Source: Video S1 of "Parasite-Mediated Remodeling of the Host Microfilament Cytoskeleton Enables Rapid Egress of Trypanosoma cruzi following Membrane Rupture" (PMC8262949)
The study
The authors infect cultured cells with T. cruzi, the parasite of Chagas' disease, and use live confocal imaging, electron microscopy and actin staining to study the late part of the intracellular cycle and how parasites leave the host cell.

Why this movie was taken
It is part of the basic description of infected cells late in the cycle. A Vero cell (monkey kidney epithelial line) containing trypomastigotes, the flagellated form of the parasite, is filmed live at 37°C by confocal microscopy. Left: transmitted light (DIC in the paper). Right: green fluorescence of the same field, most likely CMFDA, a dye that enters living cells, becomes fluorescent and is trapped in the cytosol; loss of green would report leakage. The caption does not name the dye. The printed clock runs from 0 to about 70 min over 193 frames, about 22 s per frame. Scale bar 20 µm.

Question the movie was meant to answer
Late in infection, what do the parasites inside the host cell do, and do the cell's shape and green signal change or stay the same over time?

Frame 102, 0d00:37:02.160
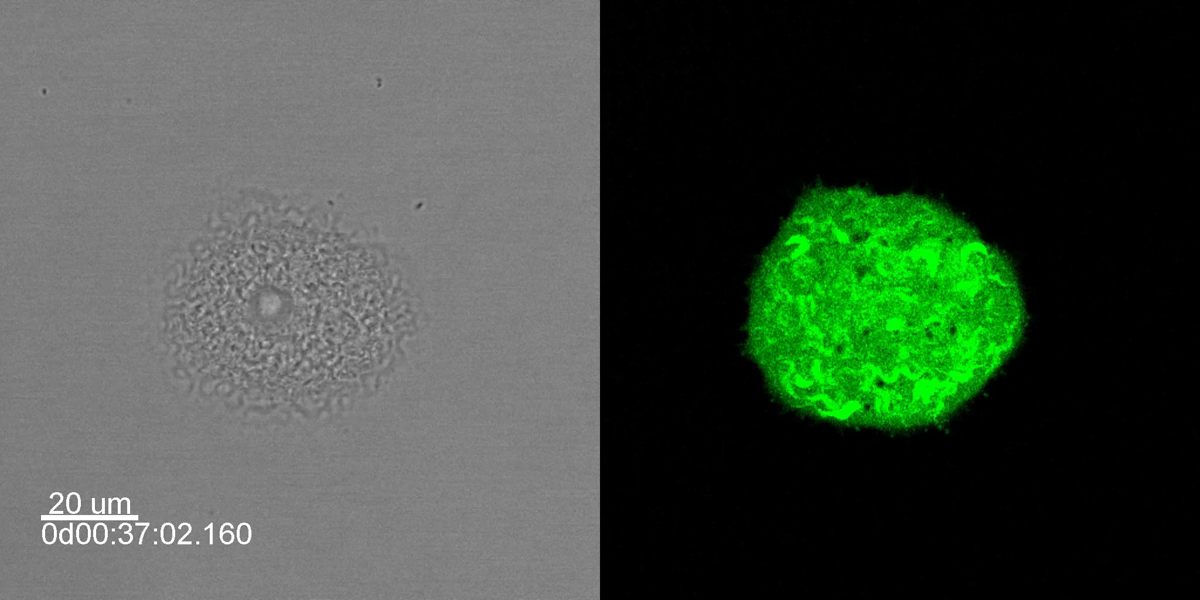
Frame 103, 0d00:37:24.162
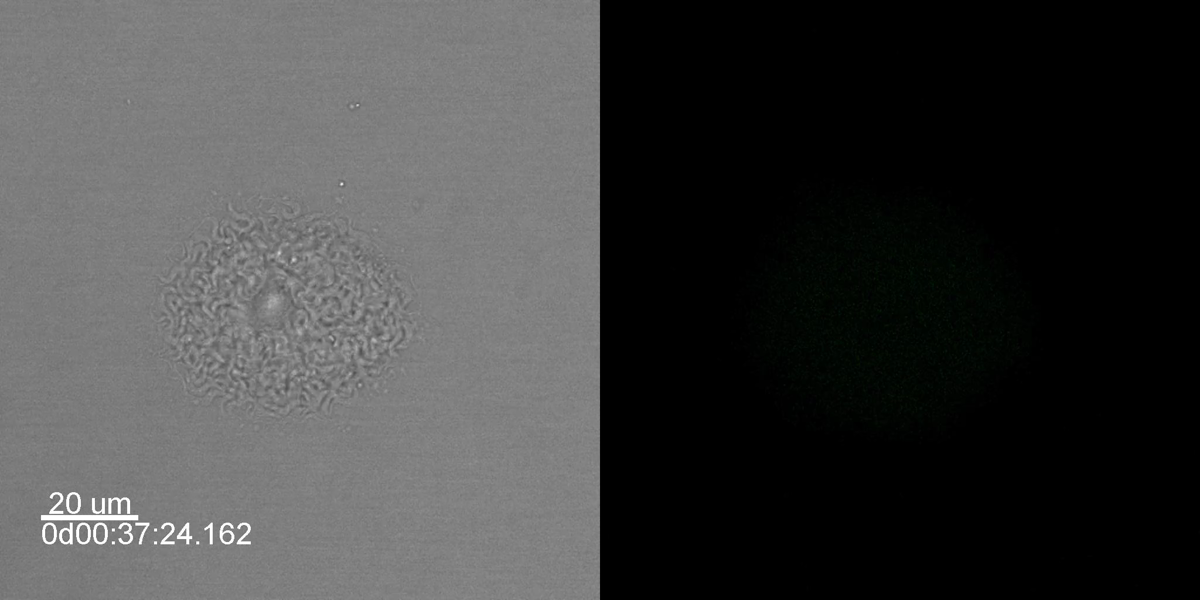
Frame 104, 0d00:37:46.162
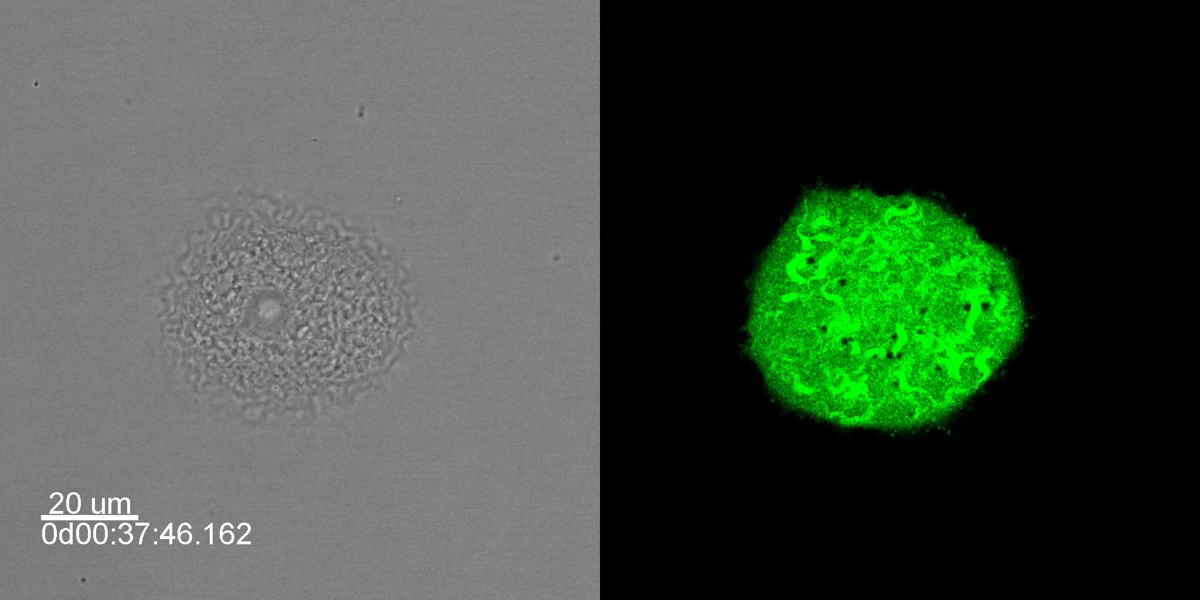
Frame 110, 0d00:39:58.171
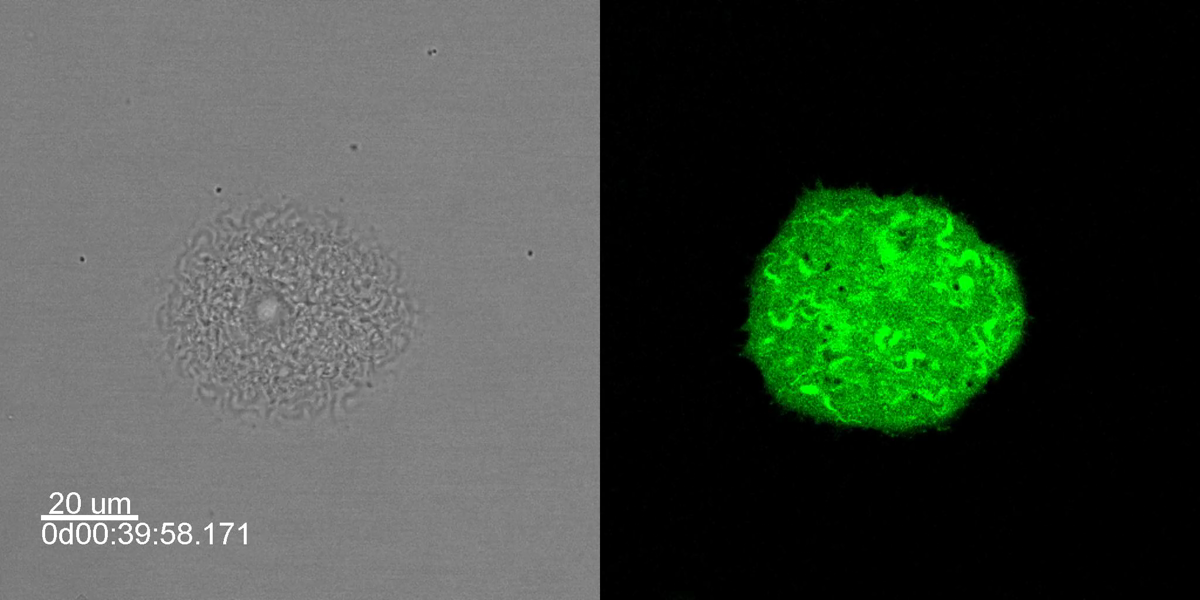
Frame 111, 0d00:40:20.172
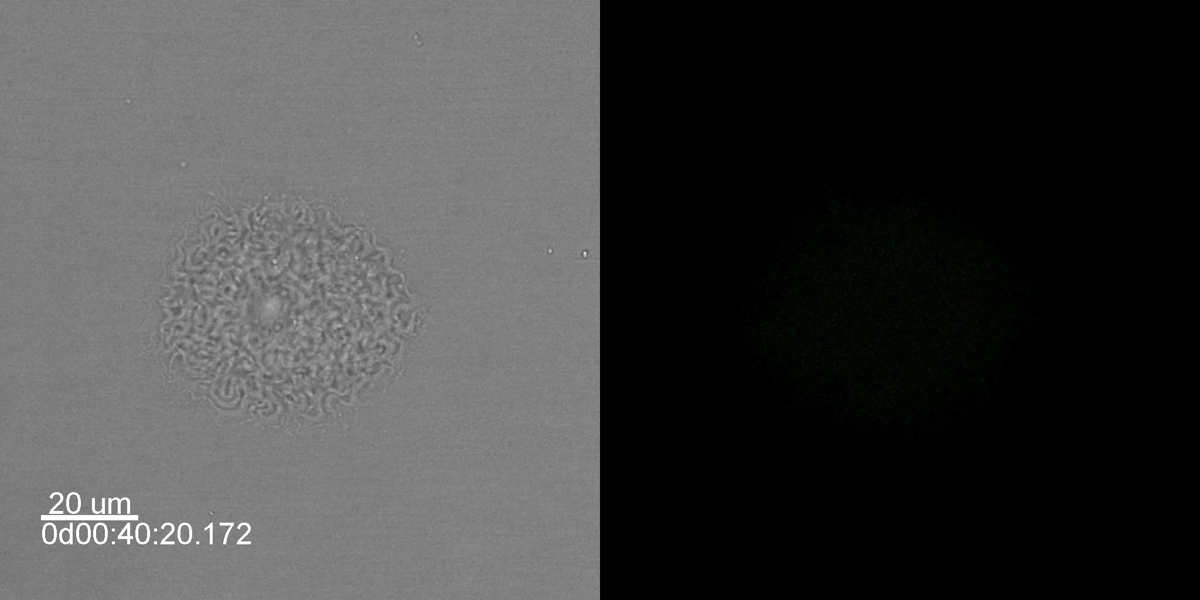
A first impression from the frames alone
Small indentations appear long before the late retraction and seem to mark where it will happen. Shallow dents are visible in the upper edge by about 36-41 minutes (35:56, 40:42), and clearer ones at 51:42 and 55:22. The same stretches become the deep notch at 64:10 and the broad concavity at 70:02, while the left margin and upper left corner stay anchored. Local weakening of adhesion or cortex may therefore precede visible retraction by 20-30 minutes. If this recurs, it could be an early sign of where the host will fail. One cell without an exit cannot show that.

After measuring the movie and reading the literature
Small edge dents precede a host cell's retraction
In one parasite-packed cell, two stretches of the edge began slipping inward by about a micrometre some 35-40 minutes before the same side pulled back by about 7 micrometres, but in the cells filmed through to exit such inward-moving edges did not mark where parasites broke out.

What could not be tested comes first: no uninfected cell was filmed under the same light, this cell carries no actin or adhesion label, and it never releases its parasites. Where exit could be checked, the failure-site idea came out one movie for and two against.

The host cell is packed with moving trypomastigotes and stays sealed. Near the end its upper and upper right edge pulls inward. I traced the edge in every usable frame with two thresholds and removed a small slide of the whole cell. In this one cell of one, two places leave the noise for good at about 19 and 23 min, before the reader's first frame. By 36-41 min they lie about 7 px (1.4 µm) in, against 2-3 px for left, right and bottom. They finish 33-34 px (about 7 µm) in. The result survives brightness matching, and threads remain where the edge had been, so this is real withdrawal. Of the 54 most displaced degrees at frames 95-115, 48-49 ended in the strongly retracted sector, which covers 108-112 of 360 degrees.

Several measurements weaken the link. An edge that only deepens must match its own end state; correlation with later motion alone is 0.32-0.40, and inside the upper sector it is not robust. Dents of 2 px occur all round, some recovering. The stretch between the dents hardly dented by the fixed threshold, yet retracted 20 px. The upper left corner moved too.

Do dents show where the host fails? In S2 the retreating flank is also the exit side (Fig 2). In S3 parasites leave at the upper right, which had moved outward (Fig 3). In S4 the margin is deeply concave at upper right (down to -29 px) and almost not concave on the rupture side (-1 to -2). Fig 4B, the same cell after exit, shows strong actin along the concave edges and none at the rupture. Fig 1's SEM, apparently of the S1 cell, has concave margins and no rupture. Concavity here looks more like tension between attachments than a weak wall; that last step is inference.

The best account is ordinary: an attached cell loses free edge between adhesions, then detaches more widely. Late actin loss (Figs 6, 7, 9) or repeated laser light may drive it; neither is tested. The paper does not report the dents. It is a modest, real observation in one cell, a new instance of familiar edge retraction.

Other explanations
1. Focal height, exposure or bleaching. For: level jumps; median green 199 to 150. Against: matched brightness, two thresholds, quiet right and bottom margins, threads. About 5% as main cause.
2. Drift. For: fitted slide of 2-3 px. Against: removed, dents remain. About 3%.
3. Light stress as the driver. For: 70 min of laser, no unlit or uninfected control. Against: nothing decisive. About 35-40% as driver (compatible with the best explanation).
4. Parasite-driven local weakening of cortex or adhesion as the driver. For: late loss of F-actin, populations of fixed cells (Figs 6, 7, 9). Against: no local label in S1; in Fig 4B the concave side of S4's cell keeps strong actin while the rupture side lacks it. About 20-25%, untestable here.
5. Autocorrelation: an edge that only deepens must match its end state. Partly true; the prediction of later motion is weak and not robust within the sector.

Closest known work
Nearest opened: PMC8262949 (source, read in full): same movie, late actin loss and missing actin at the rupture site. New beyond it: the edge time course and the early dents, in one cell.
PMC13228002 (opened, two passages): cell impedance through the T. cruzi cycle, three host response phases, parasite effects on host adhesion and morphology discussed. Differs: population signal, no edge or site.
Not opened, abstracts in search only: PMC4766498 (edge protrusion and retraction in fibroblasts), PMC3396643 and PMC4714978 (contractile actomyosin anchored at focal adhesions), PMC8787462 (trans-sialidase mutants with impaired egress).
Concave edges between adhesions and retraction fibres are established cell biology, stated from knowledge; searches gave no paper on it that I opened.

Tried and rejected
Raw displacement made the whole left margin look retracted; a cosine/sine fit removed this as a small slide. Edge kymographs of S2-S4 are limited by planes above the substrate and focus jumps; exit angles by image difference were noisy, S4 especially, so published arrowheads and frame views were also used. A chord-concavity test was run on S4 frames 40, 45, 65; it sees S1's late concavity (minimum -13.8 px at 30-60° in frame 192, against +1.2 in frame 1), but the same coarse measure hardly sees the early dents (+0.8 and -2.0 in frame 100), so it tests strong concavity only. SEM-to-movie registration was not possible: figure files are not in the sandbox. No uninfected movie exists.

